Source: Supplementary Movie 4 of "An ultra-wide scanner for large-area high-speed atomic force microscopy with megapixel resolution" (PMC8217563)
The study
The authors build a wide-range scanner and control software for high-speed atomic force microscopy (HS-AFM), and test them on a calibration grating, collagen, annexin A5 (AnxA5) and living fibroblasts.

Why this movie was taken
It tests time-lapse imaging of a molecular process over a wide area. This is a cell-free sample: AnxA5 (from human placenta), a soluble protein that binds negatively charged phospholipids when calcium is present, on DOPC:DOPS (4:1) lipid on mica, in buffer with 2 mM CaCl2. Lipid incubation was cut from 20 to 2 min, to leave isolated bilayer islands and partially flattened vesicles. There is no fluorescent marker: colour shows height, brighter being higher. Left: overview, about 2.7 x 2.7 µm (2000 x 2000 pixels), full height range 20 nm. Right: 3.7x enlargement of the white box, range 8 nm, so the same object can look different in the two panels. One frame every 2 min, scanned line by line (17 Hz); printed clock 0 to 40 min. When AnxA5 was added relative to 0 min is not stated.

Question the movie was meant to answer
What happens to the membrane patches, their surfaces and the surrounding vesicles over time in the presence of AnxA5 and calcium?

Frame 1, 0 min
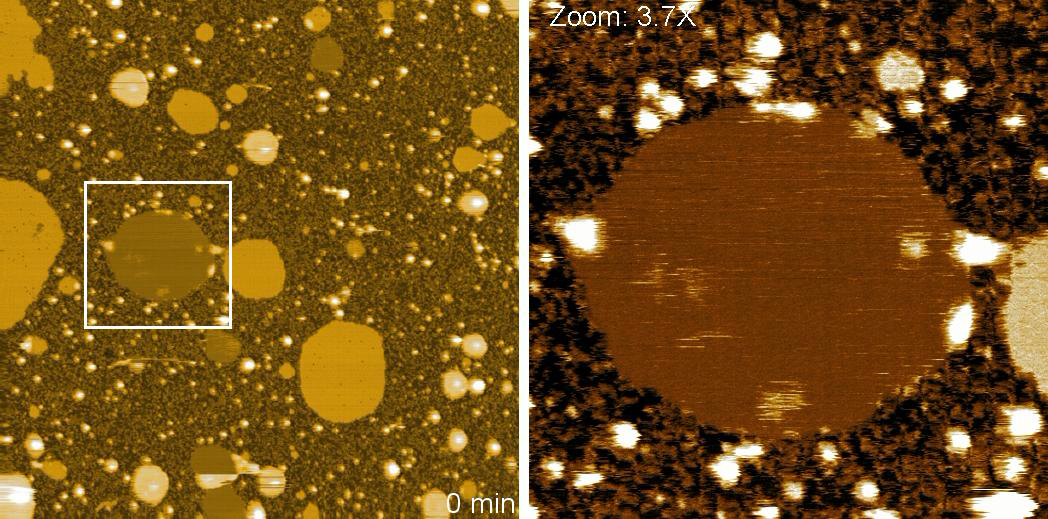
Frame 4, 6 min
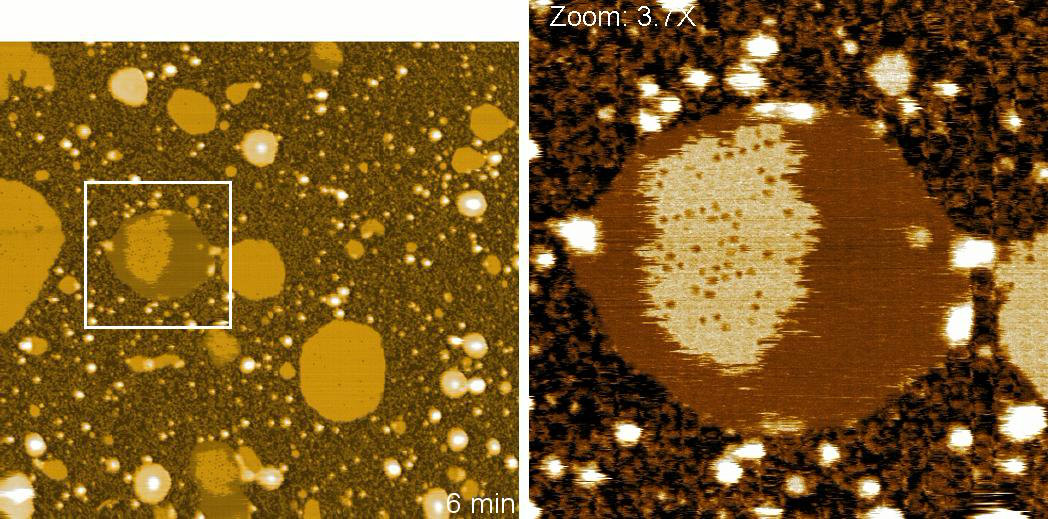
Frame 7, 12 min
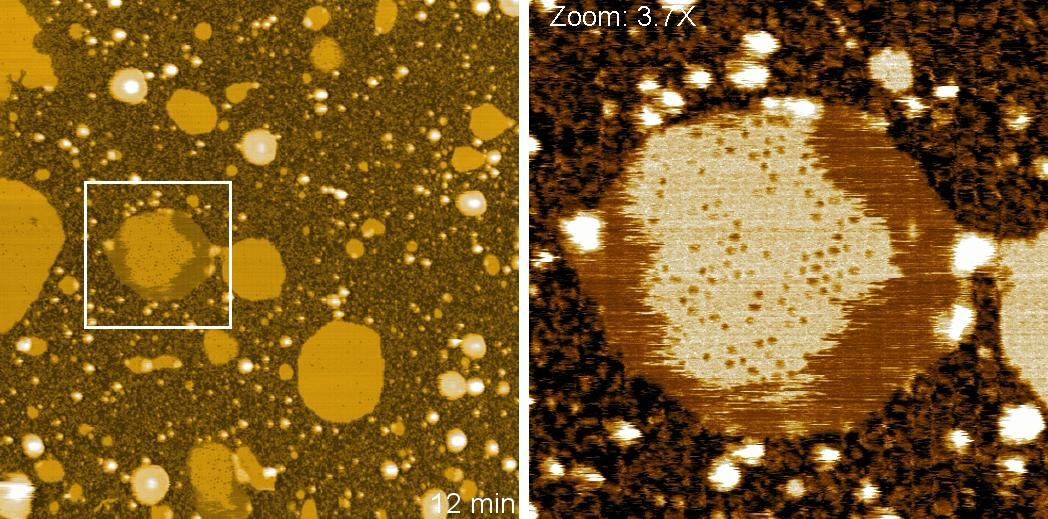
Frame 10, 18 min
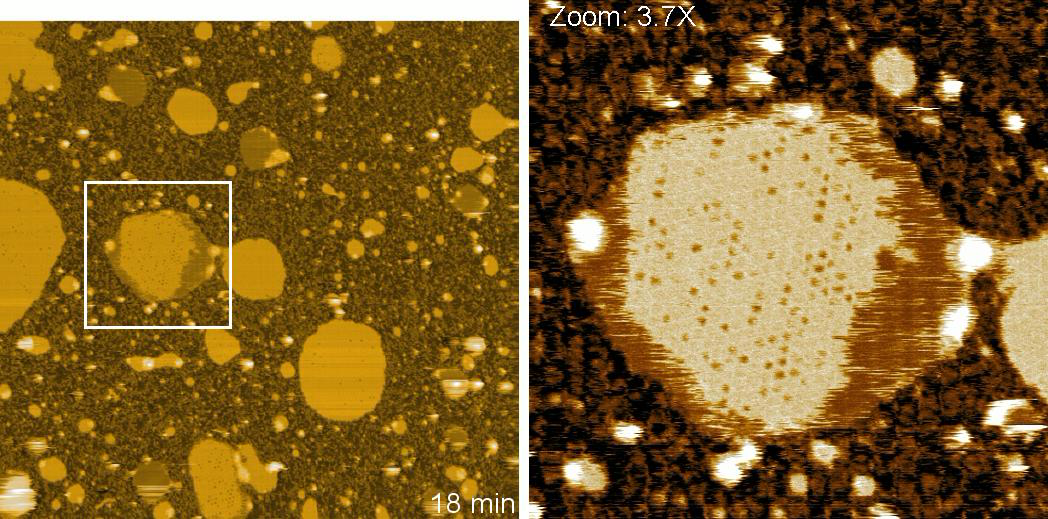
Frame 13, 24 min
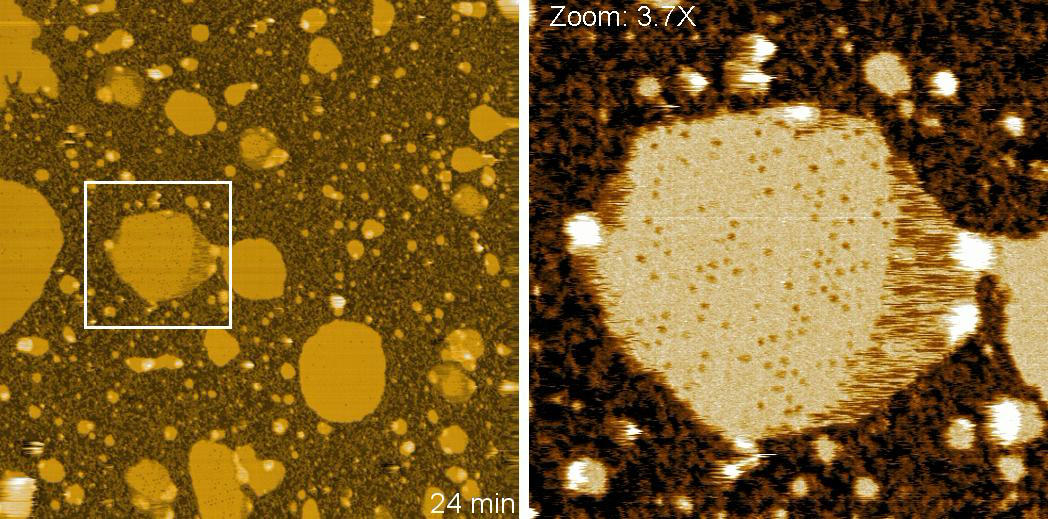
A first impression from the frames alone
Low islands begin to crystallize almost together, while tall islands are already coated. At 0 min several separate low islands are smooth. Within about 2 to 4 min each gains a raised crystal-height patch, while the tall islands barely change. If nucleation were independent and rare on each island, starts should be scattered over time, and the tall islands would have no reason to be far ahead. Inference: the low membranes may all have become available just before the clock, for example by vesicle opening during approach or a first scan, or the free AnxA5 or calcium level may have just crossed a threshold. Later rupture discs also gain coats within minutes, which favours recent exposure. Each small island seems to start from one or a few patches, so growth is fast compared with nucleation.

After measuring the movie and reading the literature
Bare membrane islands are probably newly opened vesicles
Four of five bare membrane islands start growing annexin crystals within 4 minutes; one is seen finishing its opening from a flattened vesicle just before, and six other vesicles later open and become coated the same way, so recent opening is the likely but untested reason for the other early starts.

AnxA5 needs an exposed, PS-bearing membrane. The question is why several low islands begin to crystallize together when neighbours are already coated. The decisive test, frames before AnxA5 and before the first scan, does not exist here.

The pattern is mostly there. Of five low islands at 0 min, three have a patch by 2 min and a fourth by 4 min; four sampled tall islands do not change. The fifth, which the first reader missed, stays bare until about 12 min and is overrun from its neighbour. Synchrony of so few starts at 2-min sampling is weak evidence (P = 0.06, range 0.006-0.27).

The better evidence is how such islands arise. The bottom island still carries a vesicle-height cap at 0 and 2 min, cut along a scan line; its crystal appears in the next frame. I then listed every large vesicle: 6 of 11 pass through a mostly low stage, and all six then become crystal-covered. The other five do not show this cleanly, and one becomes coated with almost no low stage. In five measured cases the new disc matches the vesicle's diameter within 5%, so a floor is probably uncovered in place, though two discs later widen by about 10%.

One result went against my first reading. Openings start at 14-18 min, yet all five measured first patches fall at 20-22 min, and later openers wait less (r = -0.94; P = 0.003-0.08 for independent waits). Opening is not a simple local clock; final sealing loss, or a shared change in scanning or solution, may matter. Surface streaks were also not a regular forerunner.

I conclude that recent vesicle opening is very likely for the bottom island (0.85) and likely, by analogy only, for the other three (0.6). Shielding of the floor and a role for the tip are untested. A threshold alone does not explain the pre-coated islands or the bare fifth island.

The source paper plots most of this timing in Fig. 4C without explaining the groups. Its 10-min incubation with 5 µM AnxA5 accounts for the coated islands. Lattice growth from mobile aggregates on bare patches is known from PMC6957514, where AnxA5 was added to open patches. What is left as new is modest: vesicle opening as the likely start of coating. A test would record from before AnxA5 addition, open vesicles deliberately, compare an unscanned area, and time each coat.

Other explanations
1. Shared trigger in solution or scanning (AnxA5 or calcium level, tip or force change). For: three starts by 2 min and 5 of 5 later starts at 20-22 min. Against as the only cause: tall islands are already coated, and E stays bare beside growing D. It may act together with opening. Likelihood as main cause of the early starts 0.15.
2. Chance synchrony of fast independent nucleation. For: P = 0.06, up to 0.27. Against: staying bare through a 10-min incubation has an 8% chance per island at the fitted rate (0.5-36%), so recent exposure is still favoured. But that rate comes from the movie, not from 5 µM AnxA5, and assumes memoryless waiting, which a check fits poorly. Likelihood 0.15.
3. Less PS in low islands. Against: all end at least 94% coated except A, still filling at its edge; it could still delay them. Likelihood 0.05.
4. Display artefact. Against: the zoom resolves lattice holes and tall islands are stable. Likelihood below 0.02.
5. New liposomes adsorbing and spreading (the paper's wording). Against for the five measured discs: present from 0 min, and initial footprint within 5%. For: later widening of about 10% in v2 and v3.

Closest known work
Nearest: PMC6957514 (opened by passages). HS-AFM of AnxA5 on DOPC/DOPS patches on mica, 2 mM calcium: mobile aggregates, one lattice, full cover within 80 s at 0.2 µM. Same: bare patch, aggregates, lattice. Different: AnxA5 is injected onto patches already open. Left as new: vesicle opening as the likely start of coating, here 1 early and 6 later cases.
PMC8217563 (source, opened): same data; coverage curves without an exposure-time explanation.
PMC9778525 (opened): AnxA5 N-terminus and crystals; my search words found nothing on nucleation or growth.
PMC2680641, PMC2672037, PMC3588056 (search openings only): liposome rupture or bilayer formation, no AnxA5.
Reviakine 1998 is cited but not opened. Seven searches; subscription literature not covered.

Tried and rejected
Streaks before crystal: withdrawn as a general rule. Noise is raised in a frame before the patch in B, v2 and v4, weakly in v1; in C, D, v3 and v6 it rises only in the frame that already has crystal, and A was low (2.9) at 0 min although its zoom shows small aggregates.
A fixed waiting time after opening: latency r = -0.94 with opening time, P = 0.003-0.08.
My earlier count of 5 of 5 later discs was a hand-picked set; the systematic list gives 6 of 11.
Smaller vesicles (17 of 28 objects, 100-300 px) give no frame at least 60% low; several vanish or become small coated patches.
The second outline method merges A, D and v6 with neighbours, so it cannot test them.
Row-to-row noise peaks at 14 min (1.157 against 1.00-1.08), when opening begins: suggestive of a scanning change, not proof.
The lowest threshold called v1 coated at 16 min; the component is gone at 18 min.

